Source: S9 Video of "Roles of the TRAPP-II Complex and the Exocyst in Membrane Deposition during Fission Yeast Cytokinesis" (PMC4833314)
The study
The authors image dividing fission yeast (Schizosaccharomyces pombe) live to ask where membrane is added and removed at the division site, and what two candidate vesicle-tethering complexes, the exocyst and TRAPP-II, do there.

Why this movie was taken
Ypt3, a Rab11 GTPase, labels secretory vesicles/compartments and is tagged with mEGFP. Signal already at the division site hides arriving puncta, so it was bleached inside boxed regions in three cells. No mutation or drug is mentioned. One panel, grayscale: the movie opens with pre-bleach stills (DIC, showing cell outlines and septa; Rlc1-tdTomato, marking the contractile ring; mEGFP-Ypt3), followed by mEGFP-Ypt3 after bleaching. A single middle focal plane was imaged every 0.5 s for 3 min; playback is 6 frames per second after bleaching. No clock or scale bar is evident in the two frames checked. Acquisition was 144 nm per pixel, but the movie may have been rescaled; cells are about 3.5 µm wide.

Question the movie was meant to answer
After bleaching, how do Ypt3 puncta move relative to the division site, and where and for how long, if at all, do they stop there?

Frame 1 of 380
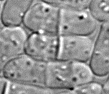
Fission yeast divide by building a wall across the cell's middle. An actomyosin ring constricts there while the cell lays septum behind it, and the plasma membrane folds inward with both. The new membrane and the glucan synthases that build the wall have to be delivered by secretory vesicles. Ypt3, a Rab11 GTPase, rides on these vesicles and late Golgi/endosomal compartments. In earlier work, vesicles of this kind travel largely along formin-built actin cables, pulled by the myosin V Myo52, and are then tethered by complexes such as the exocyst and TRAPP-II before fusing. Bleaching mEGFP-Ypt3 already at the division site should expose newcomers: where each stops, and how long it waits before fusing or leaving.

Three stacked cells are in cytokinesis. In the upper two, a septum gives a strong refractive edge that appears to span the cell in this plane, dividing it into two roughly equal halves. The lowest cell's division plane is only a faint line, so its septum is probably thinner and younger, though DIC contrast alone cannot settle that. The daughters remain joined in all three. The dark and bright granules are probably lipid droplets or vacuoles, not secretory vesicles, which are too small to resolve here. Ring state and Ypt3 traffic are not yet visible.

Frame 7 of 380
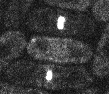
The three cells are at different stages of cytokinesis. Rlc1-tdTomato, the myosin regulatory light chain, shows contractile rings still closing in the top and bottom cells. Each appears as a compact bar spanning roughly half the cell width or less, so both rings have already constricted substantially. The saturated display hides whether the two cut sides of the ring remain separate.

The middle cell has no ring at its septum, only diffuse Rlc1, brighter than the cytoplasm of its ringed neighbours. With its clear septum, this suggests that constriction has finished and Rlc1 has dispersed from the dismantled ring, while the daughters await separation.

This corrects my staging from DIC: the top septum is probably incomplete at its centre, and the bottom cell is not evidently younger. Ypt3 deliveries can therefore be compared between two ingressing furrows and one division site past constriction. This is a second marker, not elapsed change.

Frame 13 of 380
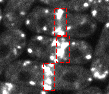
All three cells have concentrated their Ypt3-bearing membranes at the division site, with only scattered puncta elsewhere in the daughters, so secretory traffic is focused on the new membrane and wall even in the middle cell, whose ring is gone. In the top cell, mEGFP-Ypt3 forms two clusters near the cell sides with a dimmer gap where Rlc1 marked the ring, suggesting that vesicles gather mainly along the already ingressed furrow and its outer rim. The bottom cell's Ypt3 extends more continuously across the plane. The middle cell has clumps around its septum, probably supplying the daughters' new ends.

Larger puncta may be late Golgi or endosomes, or clustered vesicles. Neighbouring cells with crescent-like clusters are probably directing secretion to growing tips.

This is the steady state before bleaching, not recruitment since the Rlc1 still. Some of the middle cell's clumps lie outside its bleach box, so later arrivals there may come from very nearby.

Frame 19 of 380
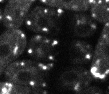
The laser has erased the Ypt3 label already stationed at the three division sites, but the vesicles themselves are presumably still there and fusing unseen. This is probably the first image after bleaching, so the loss is photochemical, not exocytosis.

The target daughters' cytoplasmic haze also dims while neighbouring cells keep theirs, as expected if a mobile Ypt3 pool diffused through the beam. Bleaching spilled further into the right-hand daughters, where puncta beside the upper two septa are gone. Early visible arrivals may therefore come mostly from the left-hand daughters.

The middle cell keeps two puncta just left of its septum, matching clumps that lay outside its box, so these are probably survivors. The top cell has a bright punctum at one outer edge of its division site, and the bottom cell a small group near one cell side. These could be rapid arrivals or incompletely bleached material; only their motion will tell.

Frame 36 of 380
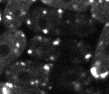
The division sites are refilling slowly: about 8 s after the previous image, none has rebuilt its Ypt3 band. The brightest puncta barely moved, wobbling in place rather than crossing the daughters as myosin V cargo would. They are probably late Golgi or endosomal compartments, or clustered vesicles.

The punctum at the top cell's outer edge stayed put throughout, so if it arrived early it is still held there; it could equally be a survivor. In the middle cell, the upper punctum stretched toward the septum and kept a dim satellite on that side, perhaps a budding carrier or a neighbouring vesicle. Its lower partner dimmed within about 2 s without leaving, so fusion is unproven; defocus would do the same.

In the bottom cell, the large punctum in the left daughter resolved into two dimmer ones. A small punctum brightened in place at one rim of the division plane over about 3 s, while a larger one roughly 1 µm away stretched and lost about half its signal. A short transfer is possible, but no run links them. The right-hand daughters' fainter puncta largely faded, though in the last frame one appeared about 1 µm from the top cell's furrow.

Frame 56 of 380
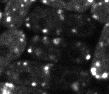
The top cell's furrow captured a Ypt3 carrier about 11 s after the bleach. A small punctum in the right-hand daughter waited for about 1.5 s roughly 1 µm away, then covered that distance in about 1 s, a plausible myosin V speed. It stopped just inward of the outer-edge punctum, and label remained there for the rest of the interval, about 7 s. Arrival therefore led to holding, not immediate loss. The outer-edge material, held for about 18 s, dimmed meanwhile, and a fainter patch strengthened at the opposite rim without a traceable source. The bottom cell's persistent cluster gained a satellite along the division plane.

The right-hand daughters are thus not poor sources, despite their bleached haze. Another punctum appeared in the same daughter and shifted slightly toward the division site within about 2 s, though it could have risen from another plane.

Compartments elsewhere remodel without travelling far: one at the top cell's old end separated into two, while the bottom cell's pair rejoined or overlapped. The middle cell's septum-side punctum loosened and dimmed. The bottom cell's small rim punctum faded within about 2 s after a stop of only a few seconds, so fusion, departure and defocus all remain possible.

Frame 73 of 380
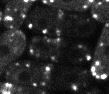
The top cell's right-hand daughter delivered Ypt3 to both sides of its furrow within about 2 s. One punctum had barely moved at first, then crossed about 1.7 µm to the furrow in about 2 s. It dimmed on the way but can be followed in successive images, and its speed, about 0.9 µm/s, fits myosin V hauling along actin cables. Label then gathered near the furrow's lower rim and was still there seconds later, so arrival did not bring immediate loss. A fainter punctum probably ran to the opposite rim at nearly the same moment, where the paired puncta merged into one patch that then held its brightness.

The bottom cell's bright rim cluster stayed docked. A left-daughter compartment there shed a satellite that moved about 0.7 µm toward the division plane within 1 s, then vanished as faint label appeared along the plane, perhaps a small delivery. In the middle cell, the clump by the septum spread into a string along the cell side, ending in a small punctum at the septum edge.

The top cell's two old-end compartments came together again, which looks like dynamic endosomes or Golgi rather than stable division.

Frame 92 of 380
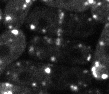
The top cell is rebuilding its Ypt3 zone along the ingressed furrow. By about 36 s after the bleach, the rim patch has become a beaded line reaching inward, while label persists at the opposite rim. A gap remains where the ring was imaged, echoing the pre-bleach pattern, so carriers are accumulating faster than they are lost. In its left daughter, a bright compartment stretched toward the site and within about 2 s shrank to a dim remnant, perhaps exporting carriers, though I cannot trace any to the furrow.

In the middle cell, the string faded as label lengthened along the septum edge, consistent with local delivery without a ring.

The bottom cell differs: a satellite joined its rim cluster, which became one larger mass, while label along the plane faded, so inward spread along the furrow is not general. A right-daughter compartment blurred, returned within seconds and later became two, showing that defocus can mimic fusion.

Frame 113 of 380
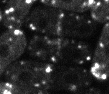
The top cell's Ypt3 zone is extending inward. Over about 10 s, the outer rim stayed labelled and narrowed to a compact punctum, while a fainter, nearly continuous line filled much of the earlier gap. I therefore no longer take that gap as a lasting exclusion around the ring. Carriers may be redistributing along the furrow or docking there singly; no tracked arrival distinguishes these.

In the middle cell, the septum-edge clump dimmed as a thin line lengthened along the septum. Label bridged from the left daughter to the septum, and faint puncta appeared briefly beside it in the right daughter, so both daughters may supply this plane, though delivery from the right is unproven.

The bottom cell's rim cluster stayed in place with only short-lived protrusions. This fits prolonged holding, but its saturated signal would also hide vesicles being replaced. Its right-daughter pair merged, then faded, which could still be defocus. The top cell's old-end compartment elongated and separated again within about 3 s.

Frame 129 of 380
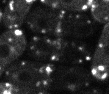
The top cell's left daughter has sent a large carrier toward the division site. Its old-end pair stayed put for about 5.5 s, drawing apart. The member nearer the furrow then ran about 1.5 µm in 1.5 s, while its partner faded in place. That start from near rest, at about 1 µm/s, fits a compartment engaging myosin V on an actin cable, and the run can be followed in successive images. It then stopped at about half its brightness where a faint punctum already sat, still about 2 µm short of the furrow, so this is transport without docking.

At that furrow, the rim punctum resolved into two and label further in condensed into a brighter spot as the line thinned between them. Carriers are probably clustering or exchanging at discrete sites.

The middle cell's septum line faded, but its lower clump kept a new satellite toward the septum for about 5 s. The bottom cell's rim cluster still holds, now with a brighter satellite on its left-daughter side, whether arriving or leaving.

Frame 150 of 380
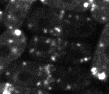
The bottom cell has given the clearest delivery sequence yet, with a right-daughter compartment exporting carriers to the division site. A hazy patch there first became a bright punctum, probably by coming into focus, then broke into three within about 1.5 s. The smallest fragment ran about 1.2 µm in its last second to the rim of the division plane, the speed reported for Myo52 and its cargo on cables (PMC3386988), and stayed there for the remaining 6 s. A second drifted slowly the same way, dimming; the third stayed behind.

That cell's rim cluster, held for nearly a minute, lost its bright core within about 2 s. Beads now line the plane from the rim inward; the cluster probably dispersed along the furrow, although some material may have fused or left focus.

In the top cell, the carrier that had stalled short of the furrow brightened, then split. Part of it ran on about 1.8 µm in roughly 2 s and reached the furrow as a bright streak, while a dimmer remnant stayed put. Delivery here was stop-and-go, with a carrier leaving a larger compartment. The middle cell shows no clear arrival.

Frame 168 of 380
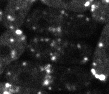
The bottom cell now accumulates Ypt3 faster than it loses it, and its left daughter is contributing. A punctum there crept along the cell side, covering only about 0.7 µm in 7–8 s. It then vanished within about 1.5 s as label on the adjacent plane brightened sharply, so it probably joined that cluster. That slow approach looks less like steady myosin V hauling than a tethered or intermittently captured compartment. An inner bead near the opposite side brightened over about 4 s and held, supporting sustained docking rather than immediate fusion. The small rim punctum also stayed in place, dimming to about half for some 5 s before recovering, so focus or exchange may hide behind its apparent persistence.

In the top cell, the streak that reached the furrow loosened over about 6 s into a dimmer, beaded patch trailing into the left daughter, while the opposite rim's line shrank to one punctum. Its inward extension was therefore transient; fusion, departure and defocus all fit the loss.

The middle cell's clump stayed put, with only a late satellite beside it.

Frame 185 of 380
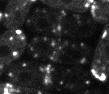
The middle cell's ringless septum is loosening one of its clumps. The lower clump, in place for at least 20 s, dimmed to less than half and elongated over several seconds, leaving faint beads obliquely along the septum. That resembles a vesicle cluster dispersing over new membrane, though fusion or defocus could account for some of the loss.

The bottom cell's inner cluster briefly stayed bright, then within about 3 s spread into a broader, dimmer patch, while the other cluster and its side branches held. The small rim punctum, which had run in from the right daughter, disappeared without a traceable path after about 18 s. Its stop was thus finite, and far longer than its run. Across the plane, a punctum in the right daughter lingered for about 4 s, then jumped nearly 1 µm toward the site in 1.5 s, still short of docking.

The top cell's trailing patch cleared back to compact furrow puncta. In an unbleached neighbour, a stationary compartment stretched and ran from its labelled tip, perhaps along a cable; long-range Ypt3 movement is not exclusively toward active secretion sites.

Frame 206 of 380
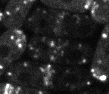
The three division sites now handle Ypt3 carriers differently. In the bottom cell, the two clusters joined within about 3 s into a nearly continuous band that then held, so carriers are probably redistributing along the furrow. The small right-daughter punctum that had advanced disappeared within 2 s, with no traceable docking. Another appeared briefly farther out, so approach does not guarantee capture.

The top cell lost label instead: its furrow punctum stretched into a line, then faded to haze by about 9 s. An arc-shaped compartment in its right daughter stayed visible, so a whole-cell focus shift is unlikely; fusion or dispersal is more plausible.

In the middle cell, the lower clump gathered again into a compact punctum. The upper punctum, about 1 µm short of the septum, stayed in place and brightened steadily, so it looks less like a docked vesicle than a compartment gaining Ypt3, as a maturing late Golgi might; movement into focus is also possible.

In an unbleached neighbour, a large compartment loosened over several seconds and vanished as a bright punctum appeared nearer the tip. It may have been remobilised, or the punctum may have come from another plane.

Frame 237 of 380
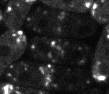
The top cell's right daughter has supplied its division site again, in stages. The arc-shaped compartment held still, then broke into two Ypt3 puncta within about 2.5 s. One ran toward the furrow and split on the way: its leading part reached the rim after covering about 1.7 µm in roughly 3.5 s, while a trailing part hung about 0.8 µm short for 3–4 s, then faded. Rim label rose as the leading part arrived and stayed for at least 5 s. Run, pause and capture fit intermittent engagement with actin cables, and one compartment can evidently supply more than one carrier. Label also re-formed at the opposite rim and stayed for several seconds, so this furrow's earlier fading was not a lasting loss of docking.

The bottom cell's band has separated into clusters again, though its outer-rim punctum stayed docked for all 15 s. The middle cell kept its upper punctum while the lower clump faded.

In an unbleached neighbour, a bright subapical pair dimmed as a bridge formed and the tip cortex brightened over about 5 s, suggesting transfer from a compartment to the growth site.

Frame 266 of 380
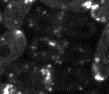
The bottom cell shows another capture at its furrow. A small Ypt3 punctum appeared just inside the right daughter, slid about 0.7 µm to the adjacent rim in about 1 s, and then held there for about 13 s, to the end of the interval. Stopping here outlasts the approach, as expected if a step after arrival, tethering or fusion, limits consumption. Its source is uncertain, because nothing marked it an instant earlier. The opposite rim's long-docked punctum dimmed only in the last 2–3 s, while inner clusters gathered again into a denser band; material may have shifted inward or fused.

The middle cell's lower clump condensed into a compact punctum over 5 s, then largely vanished by 10 s. Its bright upper punctum persisted and finally stretched along the septum-facing direction. It lies nearly 1 µm short of the septum label, so it is probably a late Golgi or endosomal compartment, perhaps about to export carriers.

The top cell's furrow label became a faint beaded line, without a traceable arrival.

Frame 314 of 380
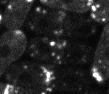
The bottom cell's furrow is gathering its Ypt3 carriers rather than emptying them. Over 24 s, scattered clusters condensed into one bright, branched mass, with an arm reaching toward the left daughter, and the site's total label rose by about a fifth. One rim punctum faded gradually and was gone by the end. The other, where a carrier had slid in from the right daughter, kept its label throughout, making about 38 s of occupation, and brightened and lengthened at the end as if more material docked beside it. This supports slow consumption after arrival, though puncta may be replaced unseen. The right daughter's punctum faded without a traceable path.

In the middle cell, the upper compartment extended a faint tail toward the septum. A punctum then brightened about 1 µm ahead over roughly 10 s, and label rose at the septum as that punctum softened. This fits my export guess, though spacing alone does not prove lineage. Three small puncta at the lower septum held for about 12 s.

The top cell's furrow label recovered briefly, then partly dimmed.

In an unbleached neighbour, a subapical compartment crept tipward for about 8 s, then apparently joined other beads merging with the growing tip cluster, suggesting a similar arrival-and-holding pattern at polarized growth sites.

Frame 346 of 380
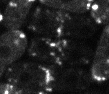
The top cell's furrow is capturing Ypt3 carriers again and holding them. Faint puncta at its lower rim drew together into one bright punctum within about 5 s, which stayed for the next 10 s and lengthened along the furrow. Total label there about doubled, so clustering of what was already visible cannot explain it; material probably joined, or rose into focus, though no carrier can be traced in. Nearer the opposite rim, a diffuse patch condensed into a bright spot for about 2 s, then broke into beads, so such clusters can be very brief.

The bottom cell's mass thinned into a line along the plane, so its gathering was reversible; the rim punctum stayed docked throughout, again favouring slow consumption after arrival.

In the middle cell, the upper compartment stretched toward the septum without advancing, and small beads appeared on its far side after about 13 s. It may therefore receive material from the left daughter as well as export it. Several septum puncta held position.

In an unbleached neighbour, the compact tip cluster spread into a crescent along the cortex, so redistribution among holding sites is not unique to cytokinesis.

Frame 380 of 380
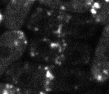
By three minutes after the bleach, the division sites are holding their carriers far longer than a run takes, but no longer clearly gaining label. In the top cell, the lower-rim punctum stayed put for another 14 s, making its stop about 26 s. Within the last 3 s it dimmed and stretched into a branched line, so it probably dispersed along the furrow, with or without fusion. In its left daughter, one compartment dimmed slowly as a punctum strengthened in place about 1.4 µm nearer the site. Nothing was seen to cross between them, so exchange or shifting focus is likelier than a run.

The bottom cell drew its left-reaching arm into a compact punctum beside the main cluster, where it remained for about 8 s. That favours docked material consolidating over a carrier streaming in. Its rim site was still labelled after about 70 s, but had dimmed by about half, so it is losing or exchanging material.

In the middle cell, the upper compartment lengthened until its label nearly bridged to the septum, supporting local export. A smaller punctum short of the septum, already present when the interval opened, waited about 10 s more, then disappeared without traceable docking.

Neighbouring tip clusters also broke up within seconds, although defocus could contribute.

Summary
Dividing fission yeast focus secretion on the division site, where new membrane and septum are built. Ypt3 marks both vesicles and the larger compartments that probably export them. Bleaching hid the resident pool, so the later label comes from newcomers plus a few possible survivors. In the first 8 s little returned, and the larger compartments mostly wobbled in place. The top cell's right daughter delivered a carrier to the furrow by about 11 s and another, probably two, by 24 s; by 36 s beaded label lined that furrow. Further deliveries followed in the bottom cell at about 60, 74 and 110 s and in the top cell at about 65 and 102 s, drawing on both daughters. The top furrow filled and faded repeatedly. The bottom furrow gained more label, which gathered into a bright mass by about 147 s, thinned, then partly regathered by 180 s. The middle cell's ringless septum also regained puncta, while a nearby compartment stretched toward it. No site neared its pre-bleach brightness. Unbleached neighbours' cytoplasmic signal fell by about a quarter, so imaging itself bleached label and full recovery cannot be judged.

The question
The movie answers this in good part. Puncta approach from both daughters, often in stop-and-go fashion: nearly still for seconds, then running about 1–2 µm at roughly 0.5–1.2 µm/s, the fastest matching Myo52 cargo (PMC3386988) (frames 36–73, 113–150, 206–237). One instead crept in at about 0.1 µm/s (frames 150–168). Some disappear before reaching the site. Those that arrive usually stop, at the outer rim or further in along the furrow. Stops at the bottom cell's rim are clearest: one tracked arrival was held for about 18 s (frames 138–174). The next kept that rim labelled for 70 s, to the end (frames 239–380), although later brightening suggests added material. A top-cell arrival held for about 12 s before merging (frames 41–65), and a rim punctum there for about 26 s (frames 323–376). A few seconds is also possible (frames 30–39). In budding yeast, single vesicles tether for about 5 s, and longer estimates were blamed on slow imaging and shared tethering hot spots (PMC9671497), so the longest stops here may be several vesicles in turn. Single-plane imaging and crowding blur identities, and loss does not prove fusion.

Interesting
First, held carriers repeatedly condensed and spread along the bottom furrow (frames 185–206, 266–346). Tethered vesicles may bind one another or slide along the membrane rather than wait independently. I am moderately confident of the redistribution but not of its cause. Photoconverting one cluster and following it in fast 3D, with and without exocyst or TRAPP-II function, would test this.

Second, the middle cell kept gathering Ypt3 without a visible ring, beside a compartment about 1 µm from its septum that brightened over some 25 s and then lasted (frames 170–380). A late Golgi maturing in place could supply septum maturation or separation locally. The persistence is fairly clear; the export is a guess. Imaging Ypt3 with Sec72 (late Golgi) and Rlc1 would identify the compartment and timing.

Third, compartments at rest for seconds suddenly ran, or split and sent off one part (frames 56–73, 113–129, 129–150, 206–237). Motor engagement may gate delivery. Confidence in the runs is moderate to good, because they can be followed image by image; the motor is inferred. Two-colour Ypt3–Myo52 imaging, plus myo52Δ or brief latrunculin treatment, would test it.

